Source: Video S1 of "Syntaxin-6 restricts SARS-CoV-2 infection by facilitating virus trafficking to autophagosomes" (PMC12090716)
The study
The authors labelled proteins near the viral receptor ACE2 soon after SARS-CoV-2 was added to cells, picked out STX6, a membrane-trafficking protein reported mainly at the trans-Golgi network with a small fraction in early endosomes, and tested what it does during infection of cultured human cells.

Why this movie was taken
It is the live-cell companion to fixed-cell images of STX6 and virus. Cells express STX6 tagged with mCherry (red) and were given concentrated pseudovirus carrying SARS-CoV-2 spike fused to EGFP (S-EGFP, green). The line is probably H1299-ACE2 (human lung cancer cells expressing ACE2), used in the related panels but not named for this movie. Cells with virus were held at 4°C for 20 min, then imaged live on a spinning-disc confocal (Dragonfly 200). Single panel, both colours overlaid, with a faint grid. Scale bar 3 µm. No clock is printed; frame interval and total duration are not stated.

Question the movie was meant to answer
How do the green pseudovirus signals and the red STX6 signals behave relative to each other over time in a living cell?

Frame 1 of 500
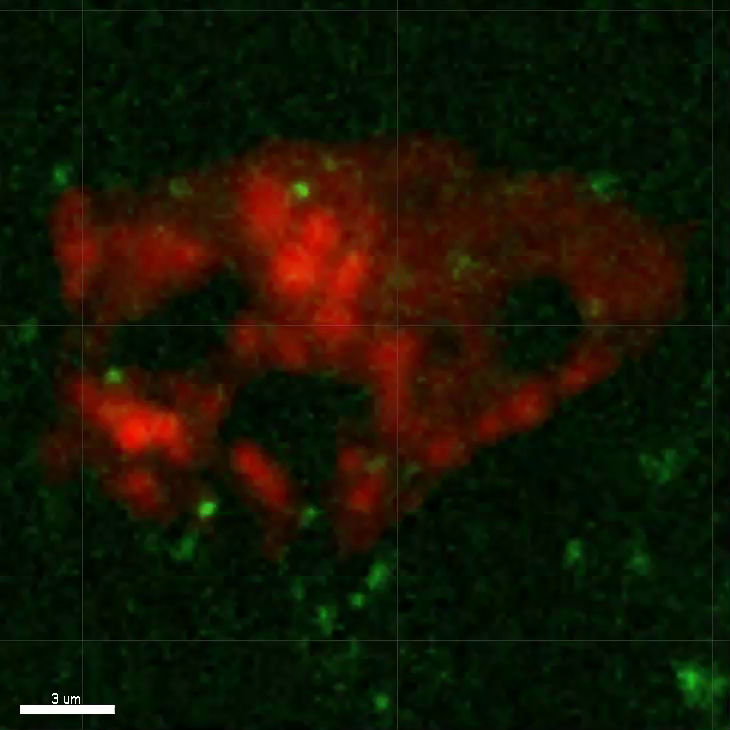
Syntaxin-6 is a SNARE: it pairs with partner SNAREs to fuse transport carriers with their target membrane, chiefly in traffic between endosomes and the trans-Golgi network. Spike binds ACE2 at the cell surface, and the virus then either fuses there or is endocytosed and fuses from an endosome. Holding cells at 4°C generally lets particles bind while stalling uptake, so warming starts entry roughly together. The movie asks whether particles then meet STX6-bearing membranes and travel with them or only pass by.

STX6-mCherry is now concentrated in blocky, elongated compartments about 1–2 µm across, probably Golgi-related and endosomal membranes, perhaps enlarged by overexpression. A weaker haze between them outlines much of the cell and probably combines small vesicles, unresolved membrane and out-of-focus signal. Several rounded regions 2–4 µm wide exclude STX6; they could be vacuoles or, near the margin, gaps between cell extensions.

Most S-EGFP puncta lie outside the STX6-labelled area or along its edge, some as clumps, as expected early in exposure. A few lie within the outline, including one beside the large central STX6 cluster, but none clearly coincides with a bright compartment. One image cannot tell whether these are internalised or still on the surface above or below.

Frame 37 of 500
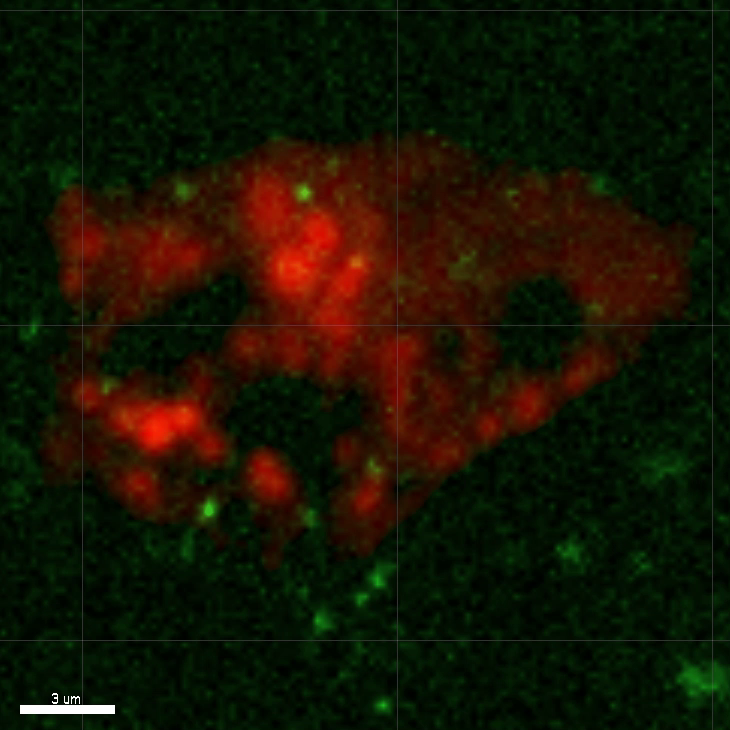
The STX6-bearing membranes are remodelling, while most virus stays where it was. The isolated rod-shaped compartment near the lower margin shortens into an oval, and the bright cluster to its left shifts and extends a lobe toward it. This probably reflects tubular endosomal or Golgi-related membranes bending and being pulled by motors, though turning or tilting in the focal plane would look similar. Membrane traffic therefore seems to be running.

The first candidate meeting sharpens on the right arm of the central STX6 cluster, where S-EGFP that was only a faint trace at the start brightens into a small spot over the bright membrane. It could be particles delivered to an STX6 compartment, or virus at a different depth. Each recorded image is held for about 13 frames, so this stretch contains only three time points and the spot's persistence is not yet established.

The punctum beside this cluster keeps its place, which fits tethering but also a surface-bound particle. Another stays against a lower STX6 compartment. Puncta outside the cell barely move, as expected for particles stuck to the substrate or an unlabelled cell surface.

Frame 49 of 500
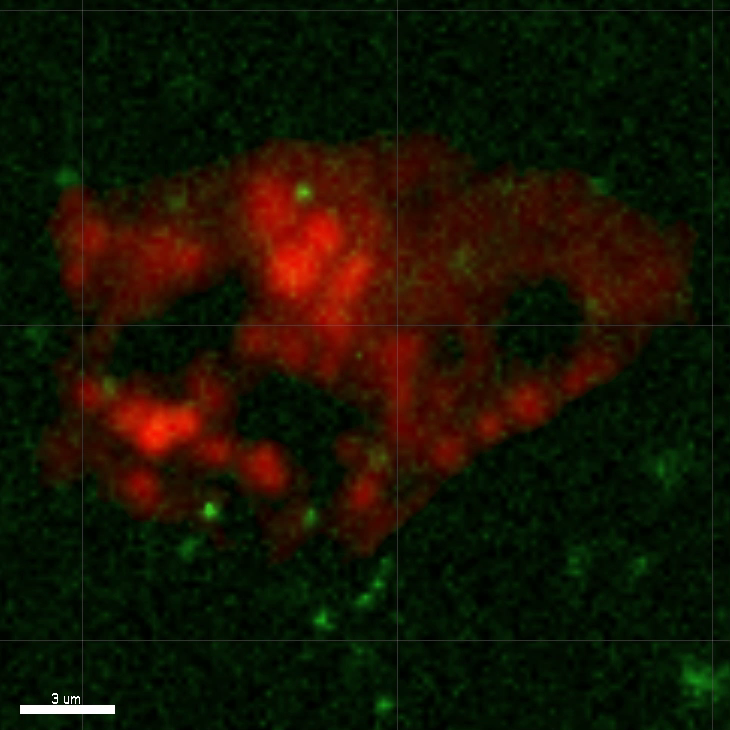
The first candidate meeting weakens without clearly ending: the small S-EGFP spot on the right arm of the central STX6 cluster falls to about half its last strength, while the arm itself remains. A faint trace at the same place still exceeds what STX6 membrane of this brightness shows elsewhere, so the particle may have shifted slightly in depth. Spike quenching or fusion is possible, but nothing here shows it. The punctum beside the cluster's upper lobes stays put, as do those near the lower margin, so these particles are probably held on the surface or on a slow membrane. Lasting proximity still does not show that they share a compartment with STX6.

The STX6 membranes keep shifting locally. The lower oval compartment now nearly touches the lobe of its left neighbour, with faint signal between them. This could be a tether or the start of fusion, but they remain two distinct bright bodies. The cell's thin margin below the oval also changes shape, so local cell movement may be carrying these compartments.

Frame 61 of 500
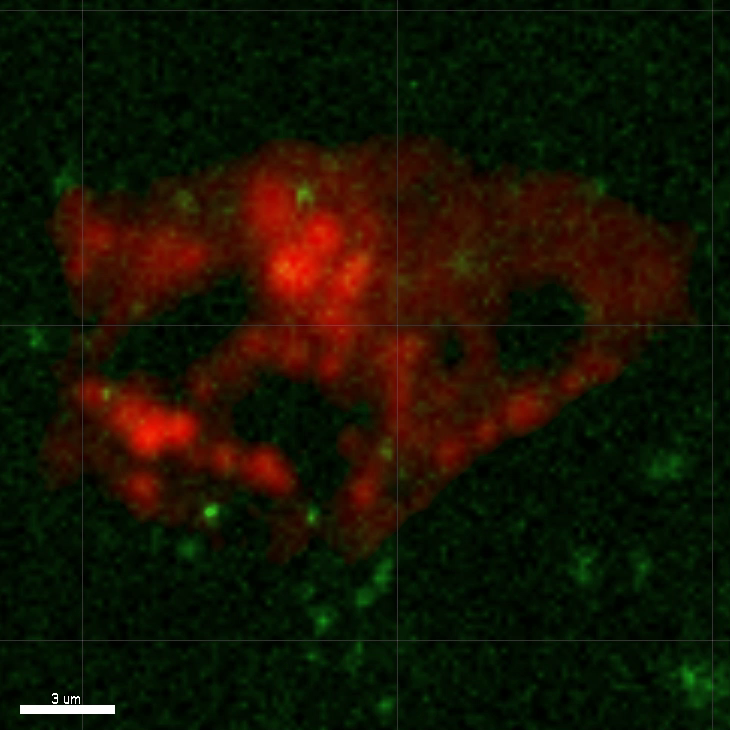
The cell rearranges its STX6 membranes around the vacuole-like gaps, while most virus still holds position. A thin STX6-bearing strand now runs from the base of the central cluster toward the lower-left one, across a break between two gaps. It could be a membrane tubule or a line of carriers, or simply a cytoplasmic bridge shifting or coming into focus. The lobe that the lower-left cluster had extended has come away as a small STX6 body: the dip behind it deepens, and it now lies closer to the lower oval, which stretches out again. A remaining dip between body and oval still leaves fusion unproven.

Weak S-EGFP signal persists at the same place on the right arm of the central cluster, so a particle probably stays near that membrane, although it could lie above, below or inside it. Another faint spot, at the far end of the lower-left cluster, now overlaps its membrane more closely. The punctum beside the upper lobes dims without leaving, perhaps through a small depth change. No S-EGFP spot clearly travels with an STX6 compartment yet.

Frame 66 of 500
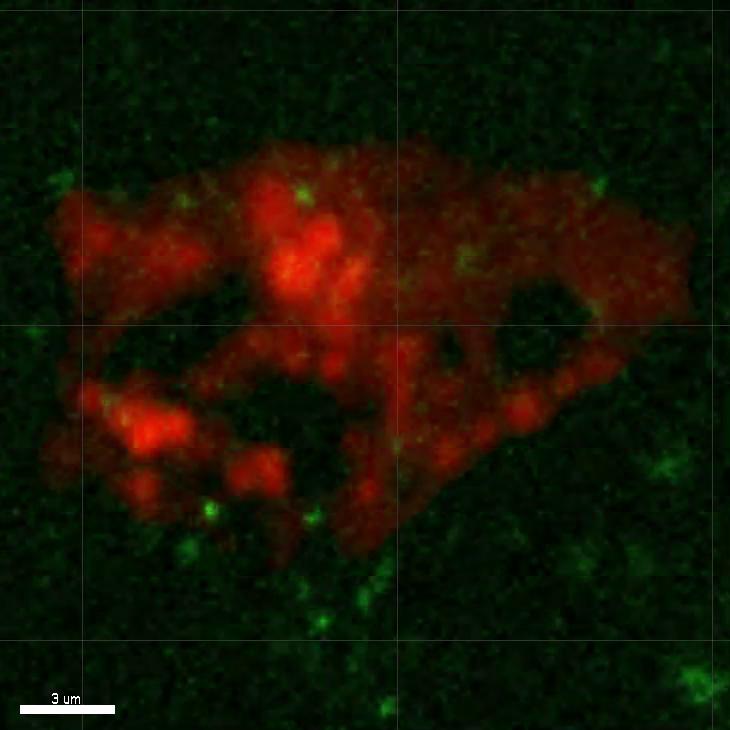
The oval STX6 compartment near the lower margin takes up the small STX6 body that had come off its left neighbour. The body no longer stands apart, and the oval becomes a broad, two-lobed block whose area rises from about 1.1 to 1.6 µm², with its STX6 signal rising by a similar fraction and a dim gap on its left. The body has probably been drawn against the oval or joined it, by motor pulling or homotypic fusion; rotation in depth alone explains the added signal less easily. The strand from the central cluster largely persists, which favours a cytoplasmic bridge over a passing carrier.

The virus does not follow this remodelling. Both S-EGFP puncta below the oval hold position, and the thin cell margin draws back from the right-hand one, so that particle is probably on the substrate or an unlabelled surface extension. The punctum beside the upper lobes also keeps its place without regaining its earlier brightness. The spot at the far end of the lower-left cluster blurs along it, still without clear joint movement.

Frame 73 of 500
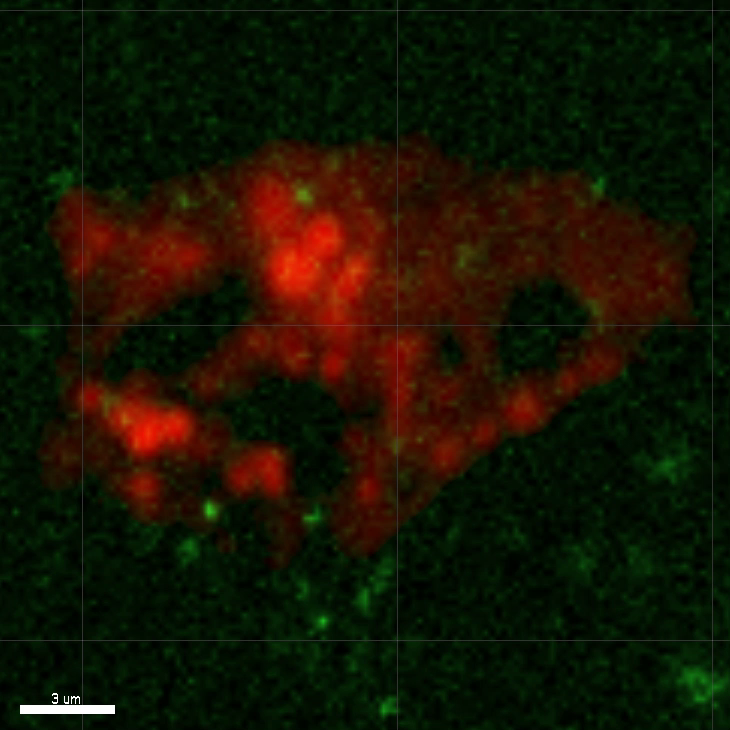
This interval adds no new moment: the file holds one recorded image throughout, so the stillness of the STX6 membranes and the virus says nothing about membrane traffic, tethering or uptake. The apparent sharpening between the oval's two lobes comes from image coding, not from the compartment.

The held image still shows where things stand. The two-lobed compartment near the lower margin lies apart from its left neighbour, as expected if a small STX6 body has docked against or joined it. The STX6-bearing strand joins the central cluster to the lower-left one. The S-EGFP punctum beside the upper lobes and the two below the oval sit outside bright membrane, while weak S-EGFP lies over the far end of the lower-left cluster and over the right arm of the central one, too faint to tell whether either is inside a compartment.

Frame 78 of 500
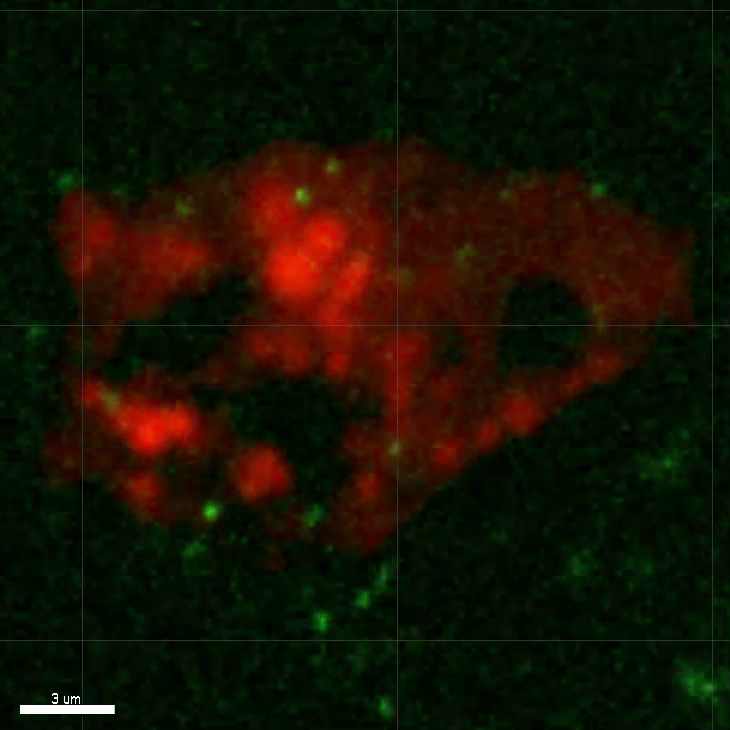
The oval STX6 compartment near the lower margin compacts from two lobes into one rounded body with no visible dip. It keeps the larger area and STX6 signal it gained when the small body reached it, which favours that body having fused with it or docked too closely to resolve, over a single compartment relaxing. Around it the cell's thin regions remodel: the projection below withdraws, leaving a faint STX6 patch, the small gap right of centre narrows, and the strand below the central cluster thins, as a shifting cytoplasmic bridge would.

The virus again stays put. Weak STX6 haze now reaches the right-hand punctum below the oval because the margin moved, not the particle, so this new contact is not evidence of uptake. S-EGFP at the far end of the lower-left cluster now resolves as a spot in a dip between bright STX6 bodies, suggesting a neighbour rather than cargo. Weak S-EGFP remains at its usual place on the central cluster's right arm, too dim to stand out by eye.

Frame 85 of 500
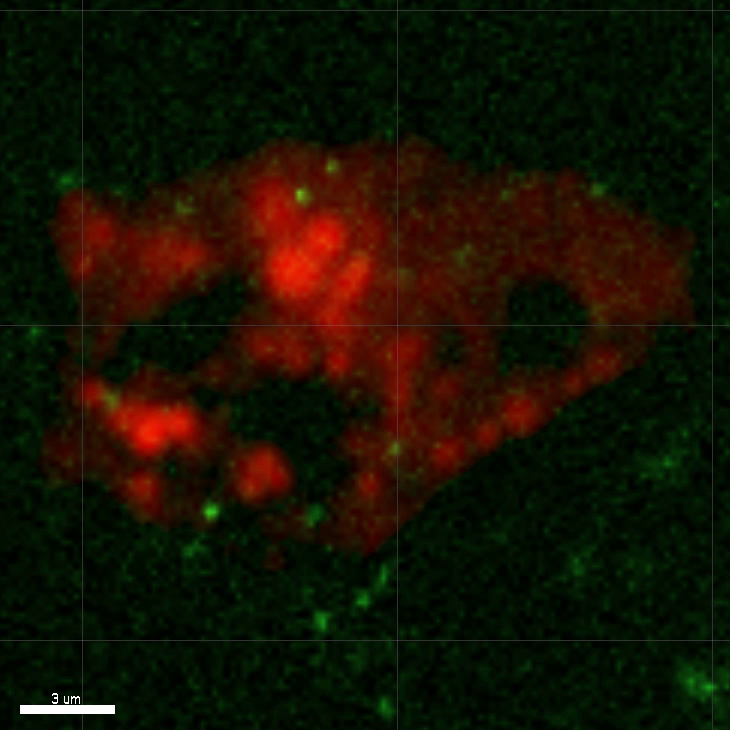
The cell cannot be followed over this interval, because the file holds one recorded moment throughout. The unchanged STX6 compartments and virus are therefore not evidence of a pause in membrane traffic, and there is no new meeting, separation or joint transport to interpret.

The oval STX6 compartment near the lower margin is a single compact body, apart from its left neighbour. The S-EGFP spot at the far end of the lower-left cluster sits in the dip between STX6 bodies, so it remains a neighbour rather than demonstrated cargo. The punctum beside the central cluster's upper lobes lies next to bright membrane without overlapping it. The narrowed gap right of centre is still visible.

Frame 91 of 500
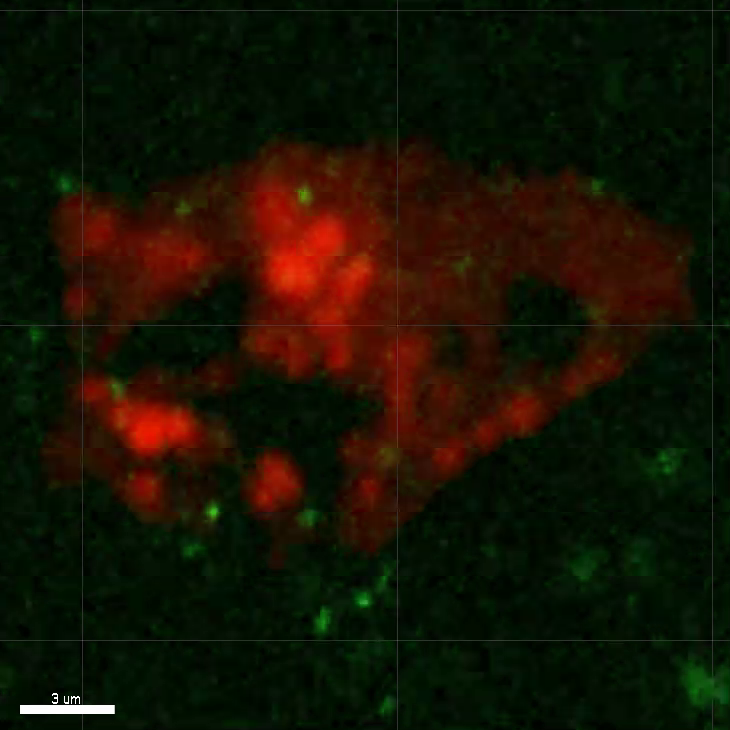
The cell's STX6 membranes move again, and the upper-left cluster appears to release a piece. A small rounded STX6 body now stands apart below that cluster, about 1.2 µm from where its lower lobe lay, and the lobe itself is gone. This fits a carrier detaching and being pulled away, although a tubule swelling whose link is too faint to see is also possible. The oval compartment near the lower margin shifts about half a micrometre away from its left neighbour.

The thin cytoplasm also retracts: the strand below the central cluster narrows almost to a break, and the large gap beside the oval now nearly opens to the outside. That favours a space between cell extensions over a closed vacuole.

The oval ends up closer to the right-hand S-EGFP punctum, but because the compartment moved; the particle holds its place, so this is approach without overlap. The left-hand punctum and the one beside the upper lobes also hold position. S-EGFP at the far end of the lower-left cluster shifts slightly toward its edge while the bright STX6 body stays, again suggesting a neighbour rather than cargo.

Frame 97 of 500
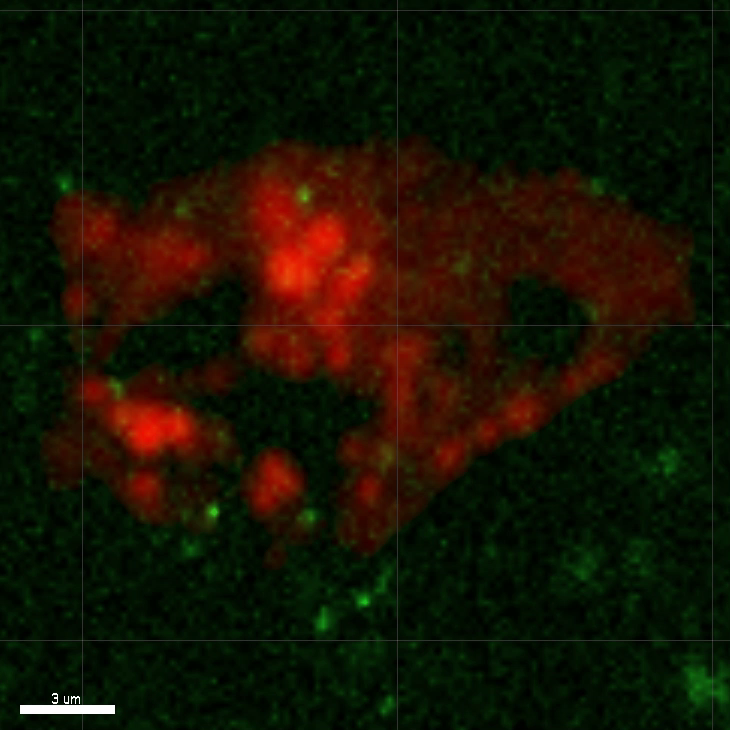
The cell holds the arrangement it reached at the last step, because the same recorded time point is held on screen. No STX6 compartment changes position or shape and no virus particle moves, but this says nothing about whether membrane traffic or virus uptake has paused.

The sharper final image does firm up some positions. The small STX6 body below the upper-left cluster still stands apart, though a thin link could be too faint to see. The S-EGFP at the far end of the lower-left cluster lies as a short streak between a small STX6 body and the large one, still a neighbour rather than demonstrated cargo. The right-hand punctum below the oval remains close without overlapping its bright membrane. Faint S-EGFP on the central cluster's right arm is weak in any one image, but it lies where it has lain since the start, which makes chance noise a poor explanation.

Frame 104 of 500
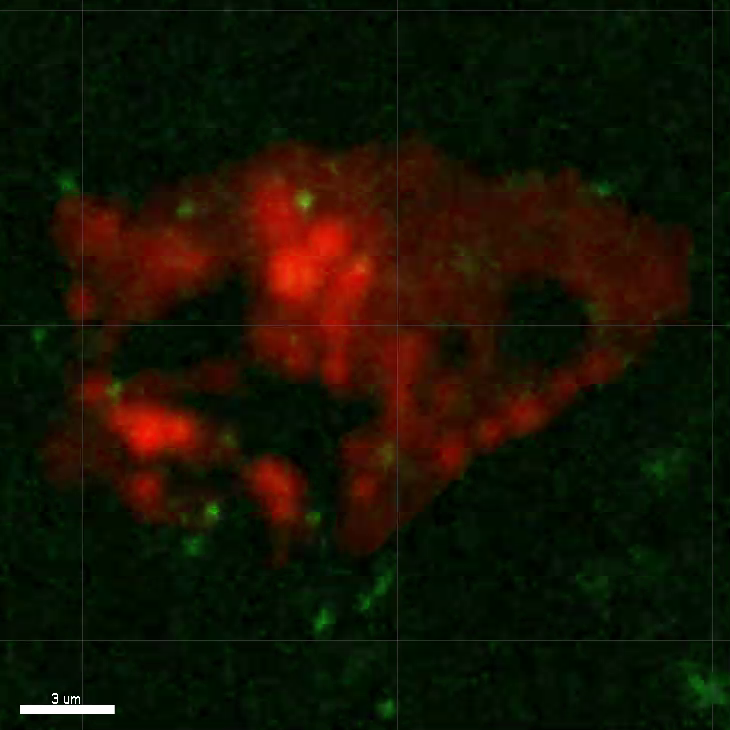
The oval STX6 compartment near the lower margin stretches again, from a rounded body into a slanted rod with one end pointing toward the lower-left cluster and the other running into the faint STX6 projection below. It keeps the extra area and signal gained from the small STX6 body, so the two now behave as one flexible compartment, probably under motor or cytoskeletal tension. The right arm of the central cluster reads as a straighter, nearly continuous rod, which could be a tubule aligning or adjacent bodies blurred together, and the weak S-EGFP on its upper part brightens without moving.

The virus does not follow the reshaping oval. The left-hand S-EGFP punctum below it holds position, and the right-hand one shifts only slightly, staying beside the rod. The punctum by the upper lobes and those lobes move together by under 0.2 µm, but a particle outside the cell shifts similarly, so this is not evidence of joint transport. S-EGFP at the far end of the lower-left cluster gathers into a compact spot between STX6 bodies, still a neighbour. At that cluster's inner end, beside the gap, a trace of S-EGFP strengthens into a new spot, which could be a particle entering focus or arriving along the thin cytoplasm.

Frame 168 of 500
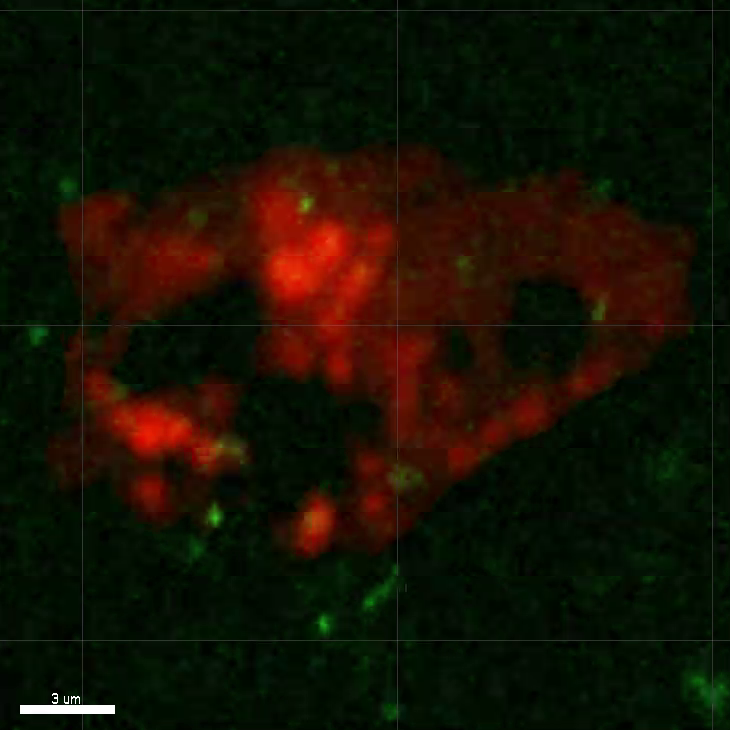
A mobile STX6 compartment reaches a virus particle here, in the clearest meeting so far with a well-resolved particle. The oval near the lower margin shortens and moves about 1.6 µm away from the lower-left cluster. The right-hand S-EGFP punctum barely moves: it first touches the oval's flank, then ends up within its outline. Here the compartment came to the particle. Docking or capture is possible, but the particle may still lie above or below it.

A second contact forms at the lower-left cluster. The strand from the central cluster briefly reconnects, then breaks, leaving a brighter STX6 body on the lower-left side. The cluster then extends an arm toward the S-EGFP at its inner end. A second faint S-EGFP spot, probably one that climbed more than 1 µm along the thin cytoplasm from near the left-hand punctum, lies over this arm and then draws up beside the first. Whether the STX6 body supplied membrane to the arm is unresolved.

On the far side of the lower gap, S-EGFP overlapping a dim STX6 body shifts by about 0.9 µm, and the dim STX6 signal largely follows it while the row of bright STX6 bodies along the nearby edge stays still. This is the first hint of joint movement, though weak.

The bright left-hand punctum below the cluster stays fixed and separate.

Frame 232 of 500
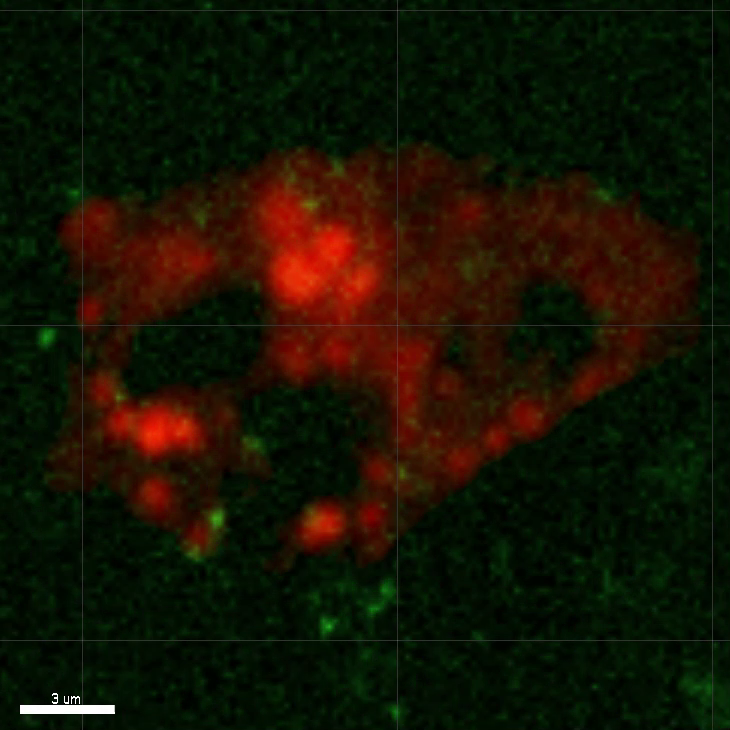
The lower-left STX6 cluster releases a carrier that travels to virus. The arm it had extended pinches off as a rounded body, passes beside the small STX6 body below, then turns toward the cell margin, reaches the bright left-hand S-EGFP punctum and slides just past it, about 2.6 µm from where it set out. This steady path suggests motor-driven transport. The two inner S-EGFP spots draw together into one brighter spot and stay behind at the edge of the thin cytoplasm, so they were not its cargo.

The punctum hardly moves, and the carrier, now clearly dimmer, was last between it and a fainter spot that was already there. The dimming could mean that it is leaving focus or starting to fuse. Again STX6 membrane comes to virus. A visit to an entry site is possible, but so is chance arrival beneath surface-bound particles.

The oval rounds up and shifts slightly, with S-EGFP still overlapping its upper rim. Persistent overlap favours docking or capture over a brief crossing, but the movement is too small to show joint transport.

